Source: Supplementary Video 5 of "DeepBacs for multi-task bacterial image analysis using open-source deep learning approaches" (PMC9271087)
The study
The authors train openly available deep-learning networks on bacterial microscopy images for several tasks, including segmentation, object detection, denoising, artificial labelling and prediction of super-resolution images.

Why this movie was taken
It belongs to the object-detection part. Live E. coli MG1655, untreated and unlabelled, are immobilised under agarose pads and filmed in bright field with a 100x objective. Three fields of view are shown side by side (Position 4, 6 and 8), one frame per minute, with a printed clock from 0 to 79 min. Scale bar 10 µm. The coloured rectangles are drawn by a YOLOv2 network and are its predictions, not manual annotations: blue, non-dividing rod-shaped cells; green, dividing cells (visible septation); red, microcolonies (defined as four or more cells in close contact). This model was trained on the entire field of view (80 x 80 µm).

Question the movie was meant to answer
How do the boxes and classes assigned by a network trained on whole fields of view compare with the cells visible in the image, over the course of the recording?

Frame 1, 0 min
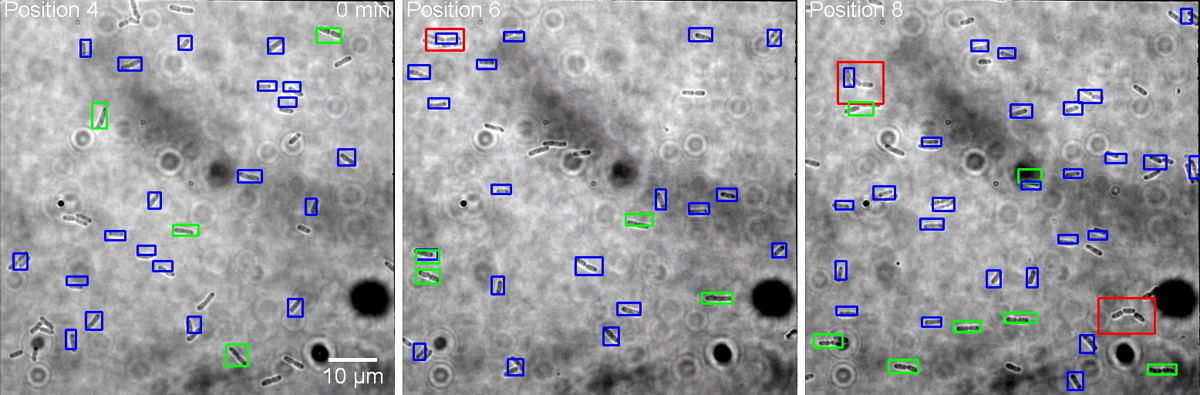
Unlabelled *E. coli* are starting life as scattered founders on a surface, before growth has packed them together. Each rod normally elongates at near-constant width by inserting peptidoglycan along its side wall, then FtsZ and the divisome build a septum at midcell. Under agarose the daughters cannot swim apart, so in rich medium, where *E. coli* can divide about every 20–30 min, repeated divisions turn a single cell into a flat microcolony. The 79 min recording therefore tests whether a network can follow the passage from rod to septating cell to cluster.

At 0 min most cells are well-separated single rods of differing length, as expected of an unsynchronised population. Several longer cells have a pale gap at midcell, consistent with septation, and two in the close-up are correctly called dividing. An arched chain, probably recent siblings still touching at their poles, is called a microcolony, although I can make out only three clear segments, short of the four required unless an outer one is already septating.

The predictions lag the biology: many rods have no box, some boxes cut across their cells, and one "dividing" call sits on a dark blemish that recurs in all three fields, so it is not a cell.

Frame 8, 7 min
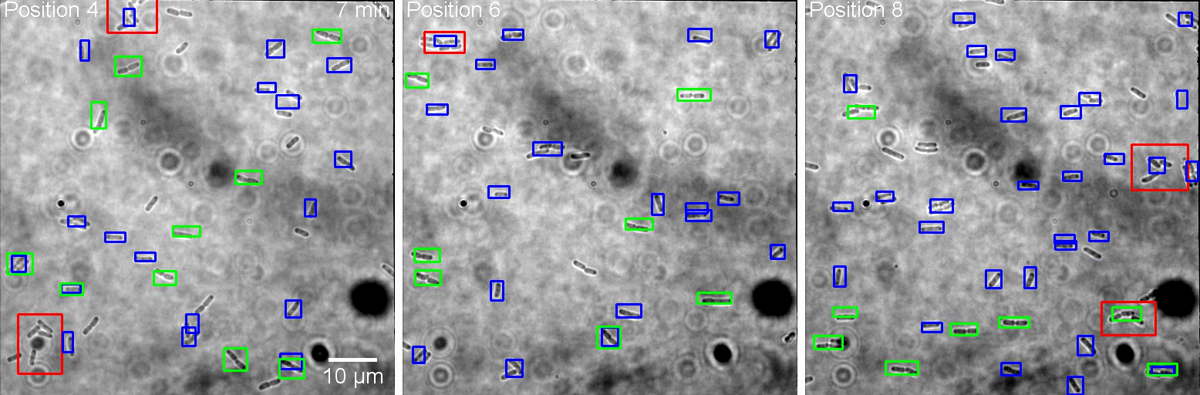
The cells are still in the founder phase. Most rods hold their positions and lengthen only slightly, if at all, and I see no dividing cell clearly split into separate daughters. That fits growth spread along the side walls: even with a 25 min doubling time, a rod would gain only about a fifth of its length in 7 min.

Several rods in Positions 4 and 6 have switched to "dividing" and mostly keep that call from minute to minute, so some are probably building septa, though the midcell gap is often hard to see. In the arched chain the new "dividing" box spans two neighbouring segments. It may mark the junction between finished siblings rather than a septum within one cell, as both look like a pale gap in bright field.

The new microcolony around loosely spaced rods in Position 8 appears without matching growth, and another in that field vanished while its cells remained. The false call on the blemish is gone, but some single rods now carry two boxes.

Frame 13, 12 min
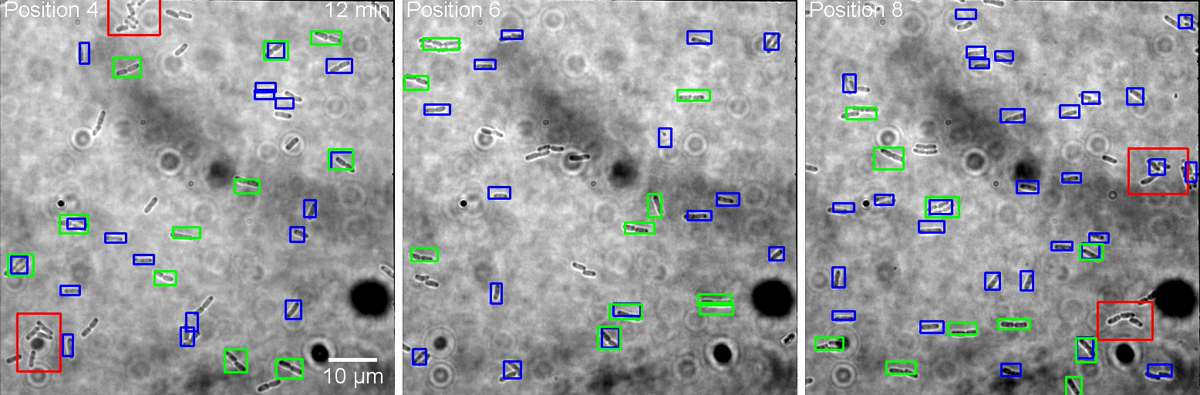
The first sisters are now visibly parting. In lower-centre Position 6, an unboxed founder with a bent midcell gap at 7 min has its two halves stepped sideways by 12 min, and the lower of two founders at the left edge does the same from about 10 min. Both must have finished enough of their septum to move as separate bodies. In other *E. coli*, old poles grip the surface more strongly, so growing daughters push toward each other and their junction buckles (PMC5856753); that probably applies here. Most other cells are still lengthening, too little to judge over five minutes.

The network misses this: the left-edge pair loses its "dividing" box at 10 min, just as it splits. Other changes have no biological counterpart. A rod in lower-left Position 8 goes from "dividing" to "non-dividing", loses its box at 10 min, then regains it while looking much the same, although septum closure should not reverse. Likewise, the side-by-side rods at upper left of Position 6 stay in place while their call drops from microcolony to "dividing".

The long rod below the ring in Position 8 becomes "dividing" from 9 min, at first with a box beside it; I see no clear midcell gap. The arched chain keeps its microcolony call but loses the inner "dividing" box, so that box is weak evidence for a septum.

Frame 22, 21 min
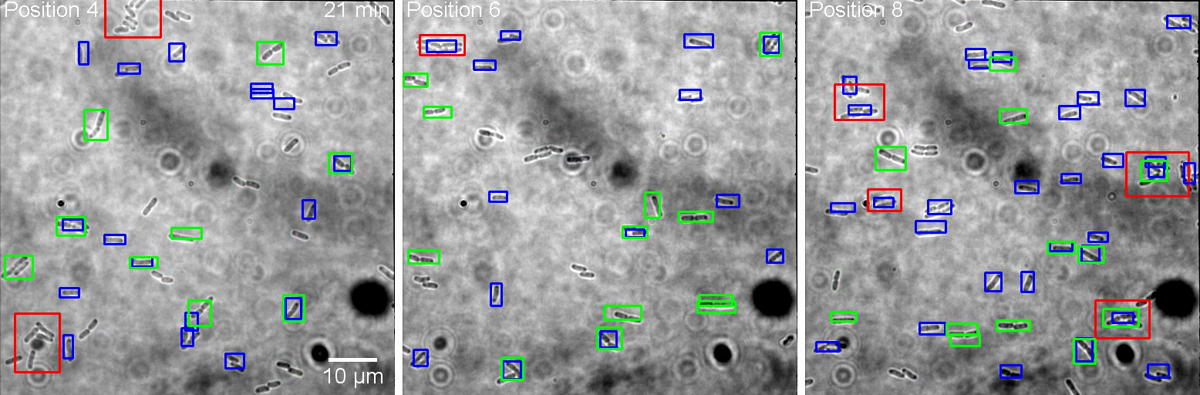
Late septation is giving way to daughter separation in several founders, while others keep elongating. In lower-left Position 8, a two-part cell bends at its gap by 14 min and its halves overlap by 21 min. In the chain against the nearby dark smudge, two segments already lie side by side when its box drops out at 18–19 min. At lower right of Position 4, a gapped cell also has its halves stepped sideways at 21 min. Intact rods gain only about 5–12% from 12 to 20 min, well below the 28% that a 25 min doubling would give in nine minutes, so growth is slow and some cells may still be adapting to the pad.

Two more cells in Position 4, one beside the dark smudge and one at lower centre, bend at a pale midcell gap, as expected when nearly finished daughters hinge at their shared poles. Both lack a box at 21 min, after the lower one flickered between "dividing", "non-dividing" and nothing. Meanwhile the rod left of the large blemish gains "dividing" from 19 min without a clear gap.

The side-by-side rods in upper-left Position 6 hold a microcolony call from 13 min. If both are septating, they could make four cells. In Position 8, however, the same call surrounds what looks like a single rod from 16 min, which no growth explains.

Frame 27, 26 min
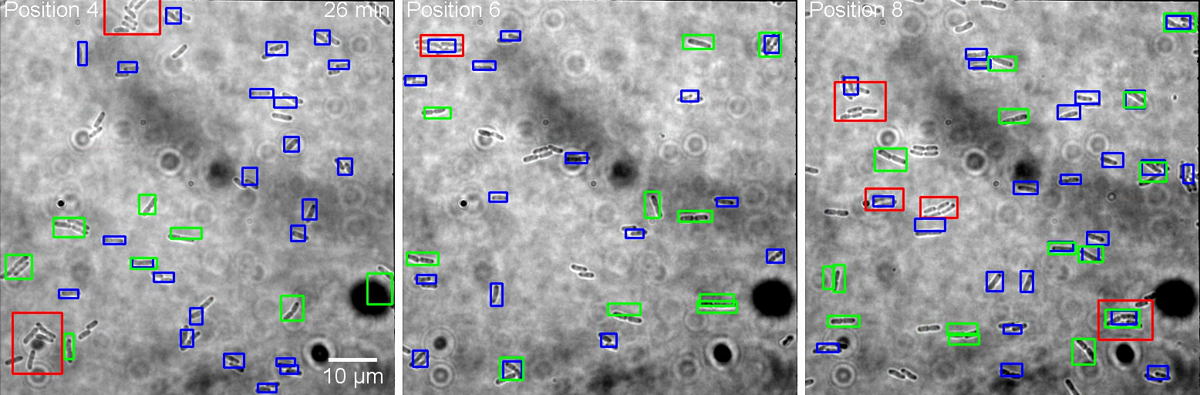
Founders are passing from septation to separation at different times, so division is unsynchronised. In left-hand Position 4, the long rod beside the ring is still boxed and nearly continuous at 21 min; from 22 min its two unequal parts meet at an angle, and by 26 min they are stepped apart. The gapped cell beside the lower-left cluster stays straight until about 24 min, then its halves begin to slide past each other by 26 min. An earlier stage appears in the rod left of the large dark blemish, which bends at midcell from about 24 min and shows two angled halves by 26 min. A closing septum probably lets the growing halves hinge at their new poles before the shared wall parts. Elongation elsewhere remains slight.

The call follows the biology for the bending rod, which carried both rod classes until 25 min, then only "dividing". The rod beside the ring instead loses its "dividing" box at 22 min, as its daughters part. Other calls do not fit: the hinged cell beside the dark smudge gains an off-centre "non-dividing" box, and a "dividing" box appears mostly over the blemish, possibly misplaced from the rod beside it. In Position 8, the right-hand microcolony call ends at 25 min although its cells remain, while another flickers on and off around a few rods without matching growth.

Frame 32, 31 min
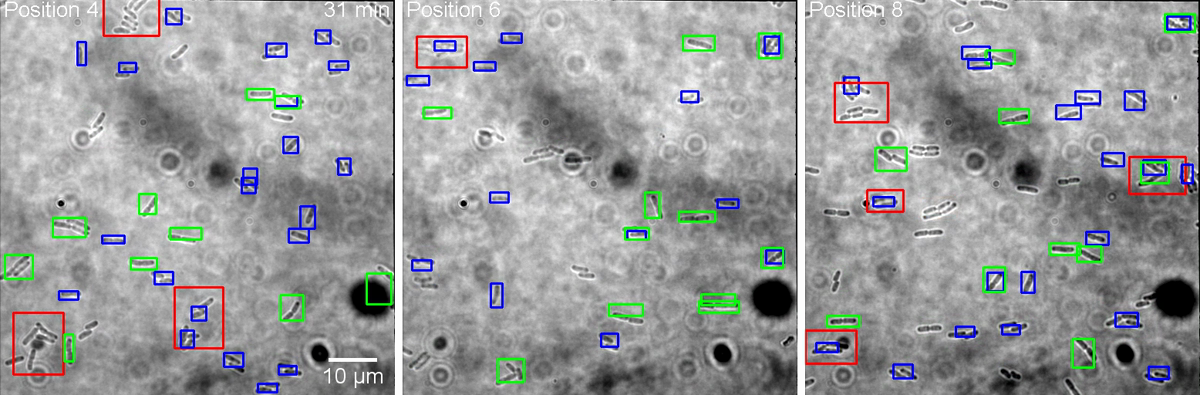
More sisters are sliding past each other while other founders are still constricting. In lower-left Position 4, the two halves that had just begun to step apart now overlap clearly, and at bottom centre of Position 8 a dark cell has opened into two angled halves when its box drops by 30 min. Earlier stages persist alongside: the small rod right of the dark smudge in Position 8 shows a midcell gap with its halves aligned at 28–31 min, and the diagonal cell at lower right keeps its gap. Closure of the inner membrane and splitting of the shared wall are separate steps, so finished daughters can stay attached, and bright field cannot tell these stages apart until they move.

Some calls now fit the cells. The hinged pair beside the smudge in Position 4 carries two "non-dividing" boxes from 29 min, probably one per daughter, though badly placed. A microcolony call at lower centre there from 28 min groups two neighbouring sites whose founders appear to have divided, so four cells are plausible.

Others do not. The diagonal cell keeps its "dividing" call, but the small two-part rod loses its box at 28 min. The cluster beside the large blemish loses its microcolony call at 29 min while its cells remain, leaving a "non-dividing" box over parts of several.

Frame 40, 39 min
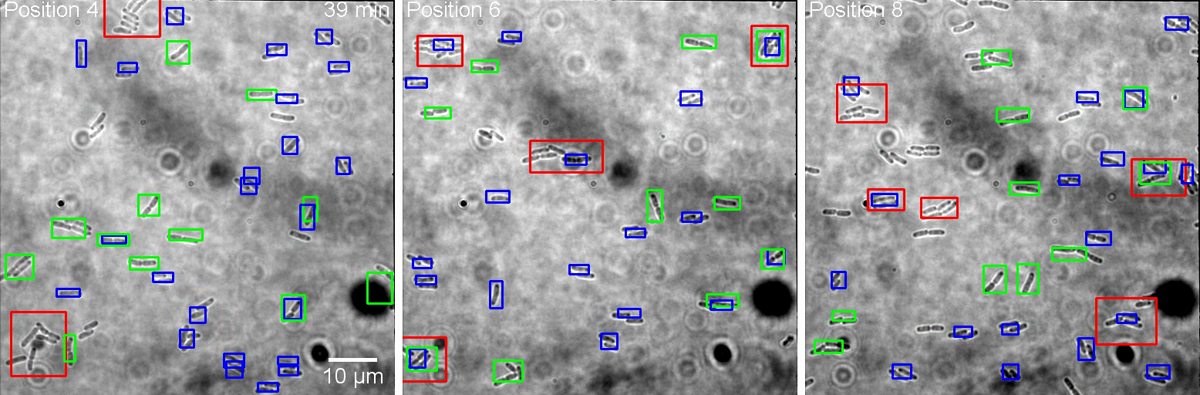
Many founders have now split, and attached daughters are rolling alongside each other. The clearest case is the long rod below the ring in Position 8: its gap hinges open at 31–32 min and the two daughters overlap along their flanks by 39 min. The two-part rod at left in that field tilts at its junction at 32 min and is stepped apart by 36 min, and the diagonal cell at lower right slips between 34 and 36 min. A pair in lower-centre Position 6 is also offset by 39 min. Rods that have not divided are about half as long again as at the start, for example 3.1 to 4.9 µm, which means a doubling time near one hour. Siblings confined under agarose probably buckle at their weak polar junction as each half grows.

Several calls follow this. The diagonal cell changes from "dividing" to "non-dividing" by 36 min and the left-hand pair from 33 min, each as its daughters slip apart, although one box still covers parts of both cells. The long rod's daughters, by contrast, lose their box at 32 min and stay undetected.

Other calls do not follow. A rod in right-hand Position 6 gains a steady "dividing" call from 33 min without a clear septum, and the central microcolony call there appears, vanishes and returns without matching growth.

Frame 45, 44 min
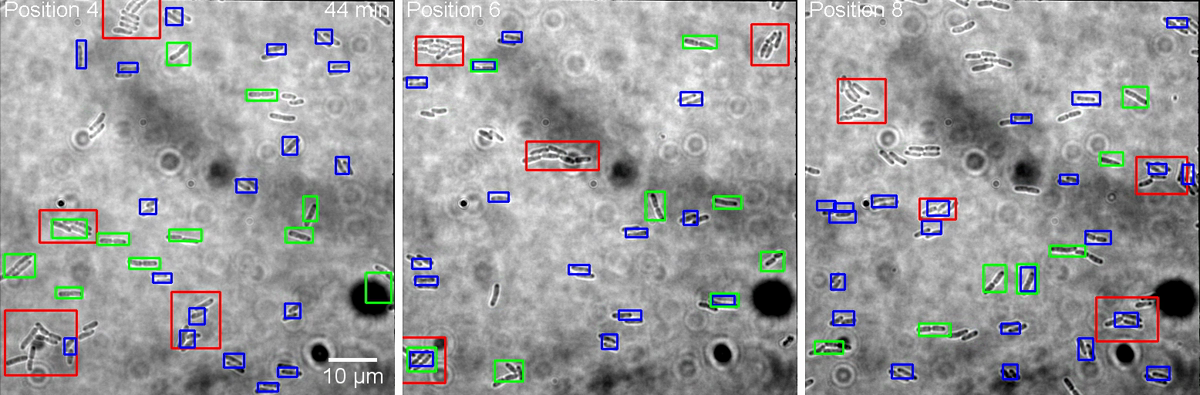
Separation and rearrangement continue site by site. In upper-right Position 4, the lost box at 43 min exposes two short sisters overlapping at their ends, and the small rod at left centre, gapped until 42 min, shows two offset cells by 44 min. In Position 8, the two-part rod beneath the central microcolony call is gently bowed at 39 min, more kinked from 40 min and clearly stepped by 44 min. Each half is probably growing against its sister, so the weak polar junction buckles. Farther down, unboxed at 44 min, short segments lie partly alongside one another.

Some calls move closer to the cells. The small rod in Position 4 turns from "dividing" to "non-dividing" at 44 min, as its daughters part. The apparent single rod beside the small dark spot in Position 8 loses its microcolony call at 44 min, and the true groups at the upper corners of Position 6 shed their inner rod boxes. Yet two parallel, gapped rods in Position 8, forming about four segments, get no microcolony box. A two-part rod at left there gathers three "non-dividing" boxes, some misplaced. In Position 4, two microcolony calls flicker without matching growth.

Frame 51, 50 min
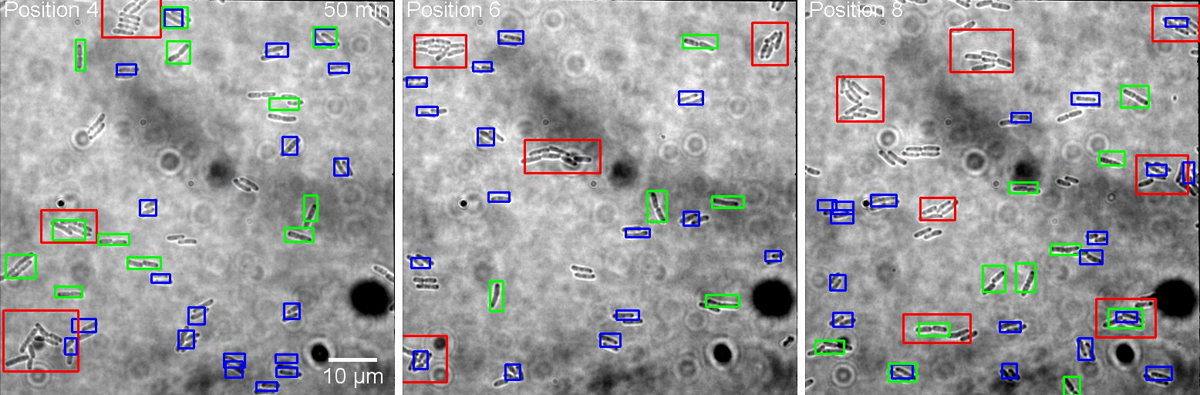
Sisters lying side by side are now a common local arrangement, made by growth after their junction gives way. In Position 4, the pair beside the dark smudge, hinged at 21 min, loses its box at 47 min and from 50 min, showing two cells flank to flank. Just right of centre there, another long founder parts, its halves stepped sideways by 48 min. In Position 6, the left-edge and lower-centre pairs that slipped apart by 12 min now lie almost parallel, so they are sisters rather than neighbours that landed together. On agar, most *E. coli* daughters align this way after the first division, whereas few do on hyaluronic acid gel, which points to contact with the surface (PMC2818839). Both rods of the left-edge pair carry a midcell gap, so a second round of division is under way.

The calls change faster than the cells. In Position 8, microcolony calls appear from 49 min around rods at the top and lower centre that were already present, so no growth explains them. The upper-left parallel rods there still get none. The false "dividing" box on Position 4's blemish vanishes at 48 min, leaving the rod beside it undetected.

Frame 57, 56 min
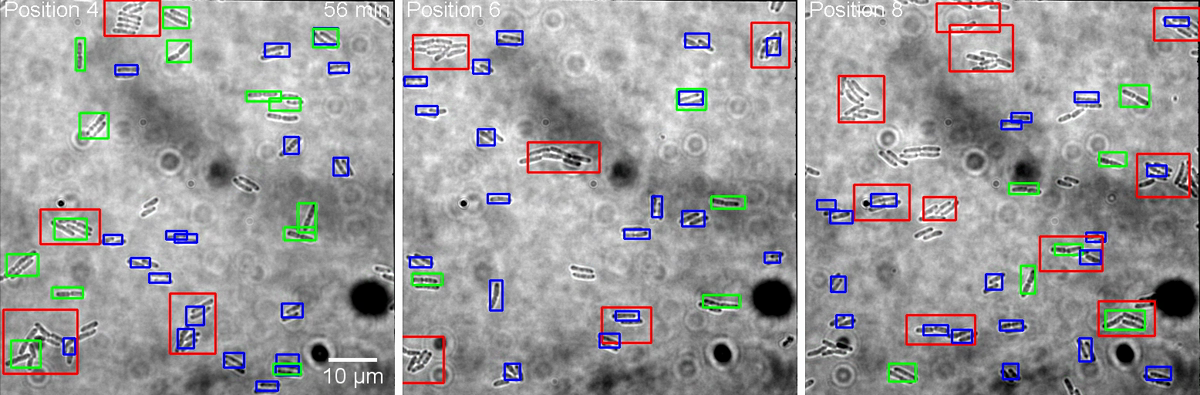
First divisions are still finishing in slower founders while faster ones enter a second round. In Position 8, the left of two neighbouring diagonal rods parts at 51–53 min into two overlapping cells. In Position 4, two horizontal gapped founders left of centre also step apart at their gaps between 50 and 53 min. In the left-edge pair of Position 6, both rods show midcell gaps. They are sisters, so this fits a second division with similar timing: sisters begin close in size and cycle stage, though one pair proves little. At lower left there, the lost inner box by 55 min exposes several short segments lying flank to flank, supporting a compact sibling cluster.

Some calls follow the splits: all three parting founders change from "dividing" to "non-dividing" within a few minutes of separating. Others do not. The left-edge pair gains a "dividing" box from 53 min around its upper rod only; its partner stays undetected. The upright rod nearby switches from "dividing" to "non-dividing" at 53 min while remaining one gently bowed cell, so this is reclassification. In Position 8, a microcolony box appearing at left by 56 min encloses one rod and a dark spot, which growth cannot explain.

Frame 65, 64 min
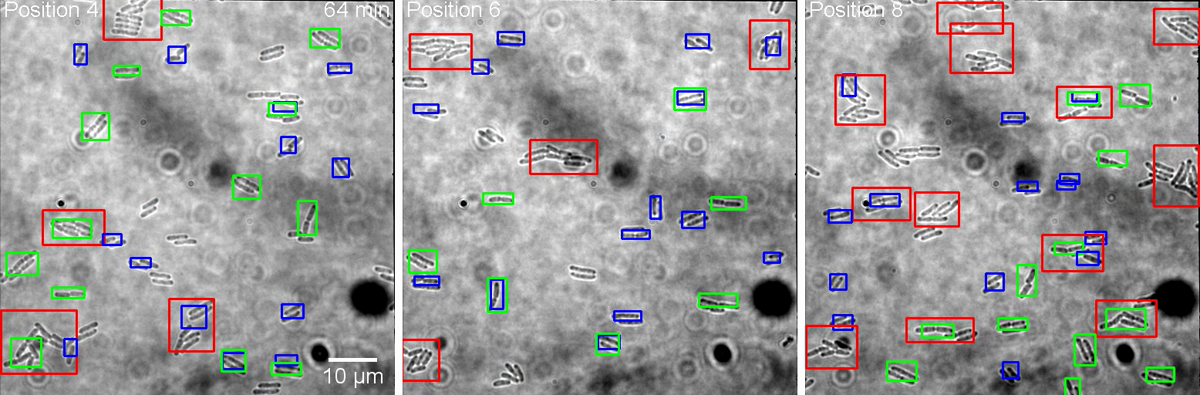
Late founders are splitting while older sibling groups grow as compact patches. In upper-left Position 4, a straight gapped rod at 58 min has become two overlapping sisters by 60 min, and a nearby oblique rod bends at its gap and parts by 64 min. In Position 8, the rod below the dark smudge steps sideways at midcell from about 60 min, with the second daughter visible below it by 64 min. In the right-hand cluster of Position 8, losing the inner box by 61 min exposes parallel rods, some with a pale midcell gap, beside angled neighbours. This probably reflects siblings that stayed touching through successive septations, since the pad keeps them in one plane, though founders that landed together could contribute.

Several calls track this. All three splitting founders change from "dividing" to "non-dividing" as they part. The short overlapping pair near the smudge goes from no box to one at 57 min, then to one per cell at 64 min, and the lower-left cluster of short segments in Position 8 holds a microcolony call from 59 min after flickering.

Others do not. Position 6's upright rod regains "dividing" from 60 min beside its "non-dividing" box while still one cell. The short-segment cluster at lower centre there loses its microcolony call by 60 min although its cells remain.

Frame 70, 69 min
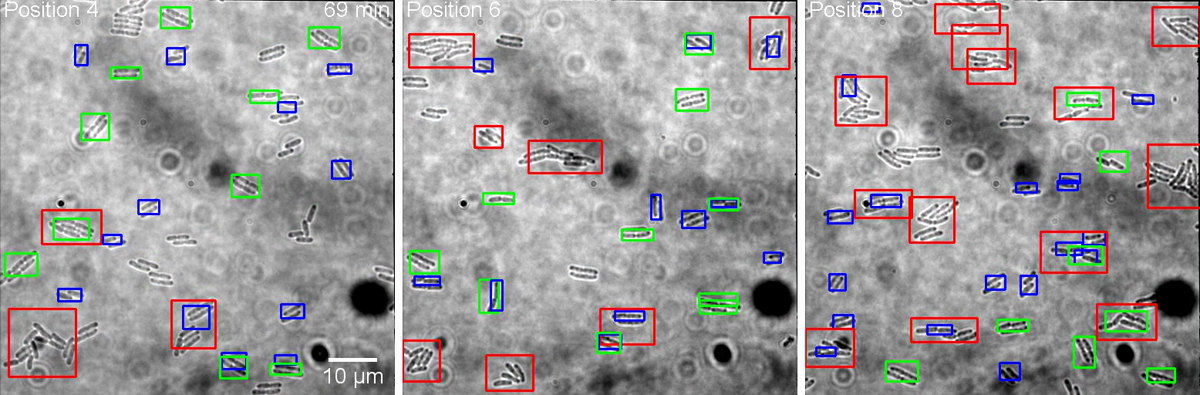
Splitting continues in the last undivided founders, and older daughters rearrange into small patches. In upper-right Position 8, a long gapped rod parts at 64–66 min, and in the same minutes the right of the two diagonal rods becomes two overlapping cells. The small rod right of the dark smudge bends more sharply at its gap, a stage before slipping. In right-hand Position 4, the upright rod loses its "dividing" box after 64 min, exposing short segments joined at an angle, probably because attached poles buckled as they grew. The lower-left cluster there, without its inner boxes, is a branched group of many short cells.

In Position 6, the right-hand rod doubted at 39 min has a midcell gap at 64 min and its halves begin to step sideways by 68–69 min, so its "dividing" call was early but became sound. The parallel pair beside the large blemish alternates between one and two "dividing" boxes from 67 min. Both rods look gapped, so similarly timed septation is plausible.

The short-segment cluster in lower-centre Position 6 regains its microcolony call at 68 min, whereas the crowded parallel rods at the top of Position 4 lose theirs, although they remain. In Position 6, a microcolony box seen earlier returns around two separate sibling pairs, without matching growth.

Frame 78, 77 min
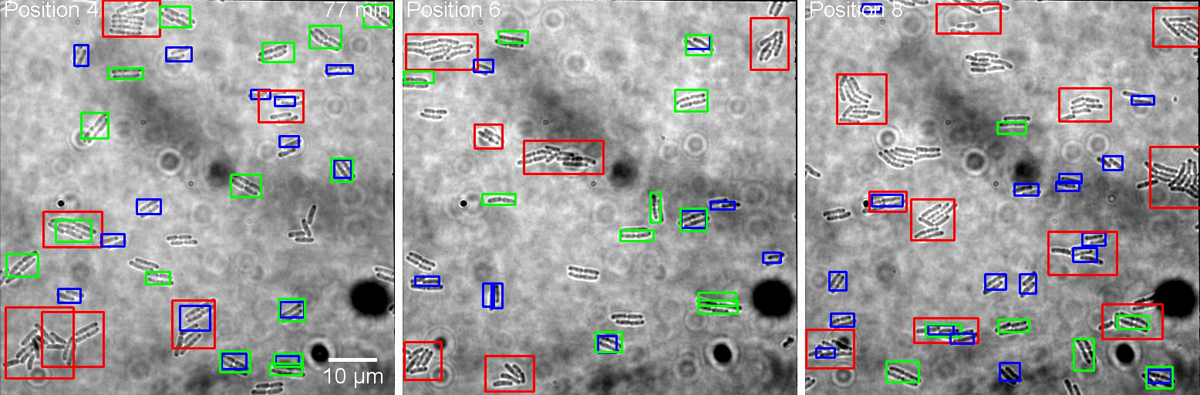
The slowest founders finish a first division while sibling groups consolidate as side-by-side patches. In Position 8, the small rod right of the dark smudge, sharply bent at 69 min, has two overlapping daughters by 71 min. In Position 6, the right-hand rod's halves overlap by 72 min, and the upright rod, still one bowed cell at 70 min, becomes two cells side by side between 71 and 74 min. In upper-right Position 8, the loss of the inner "dividing" box from 73 min exposes a bowed, gapped chain stacked on parallel rods. In upper-left Position 8, short cells form a fan. Attached sisters probably slide and bend against each other as they grow. Many patches still hold only a few cells, whereas 25 min doublings would give about eightfold growth by now, so division on this pad is slower.

The three newly split founders all end as "non-dividing", and the upright one gains a box per daughter by 74 min. Both patches are now called simply microcolonies, which suits them. But the stacked rods at top centre of Position 8 lose that call from 74 min while remaining together, and the crowded rods at the top of Position 4 regain it from 73 min. The box joining separate pairs in Position 6 is gone by 70 min. In lower-left Position 4, one branched cluster gets two overlapping microcolony boxes from 76 min, which is double detection, not a new colony.

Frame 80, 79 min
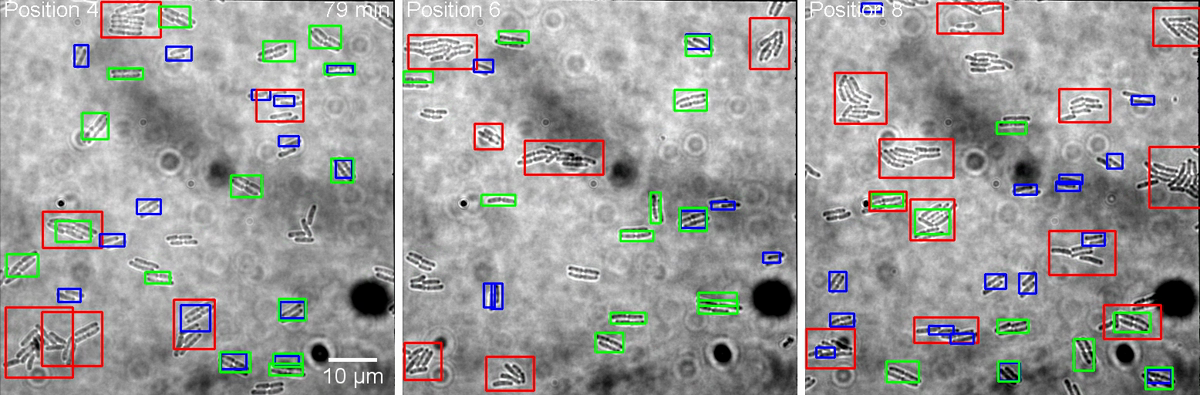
The sibling groups show no visible change in shape or membership over these two minutes, and no cell splits. That fits slow wall growth: even with a 25 min doubling time, a rod would lengthen only about 6%. The recording ends with mostly small side-by-side groups, some with midcell gaps, so further septation is probably under way in cells still held by their sisters.

Some calls catch up with older biology. The fan of short cells at left-centre Position 8 gains a microcolony box from 78 min, although already a group. At right there, a "dividing" box at 78 min spans two segments meeting at an angle, then vanishes. This is probably a junction between finished sisters. Lower down, two small diagonal pairs each carry one "non-dividing" box across both rods.

Position 4's top group loses its microcolony call at 78 min and regains it at 79 min. YOLOv2's coarse grid probably merges such small, touching cells, whereas larger groups are caught more steadily.

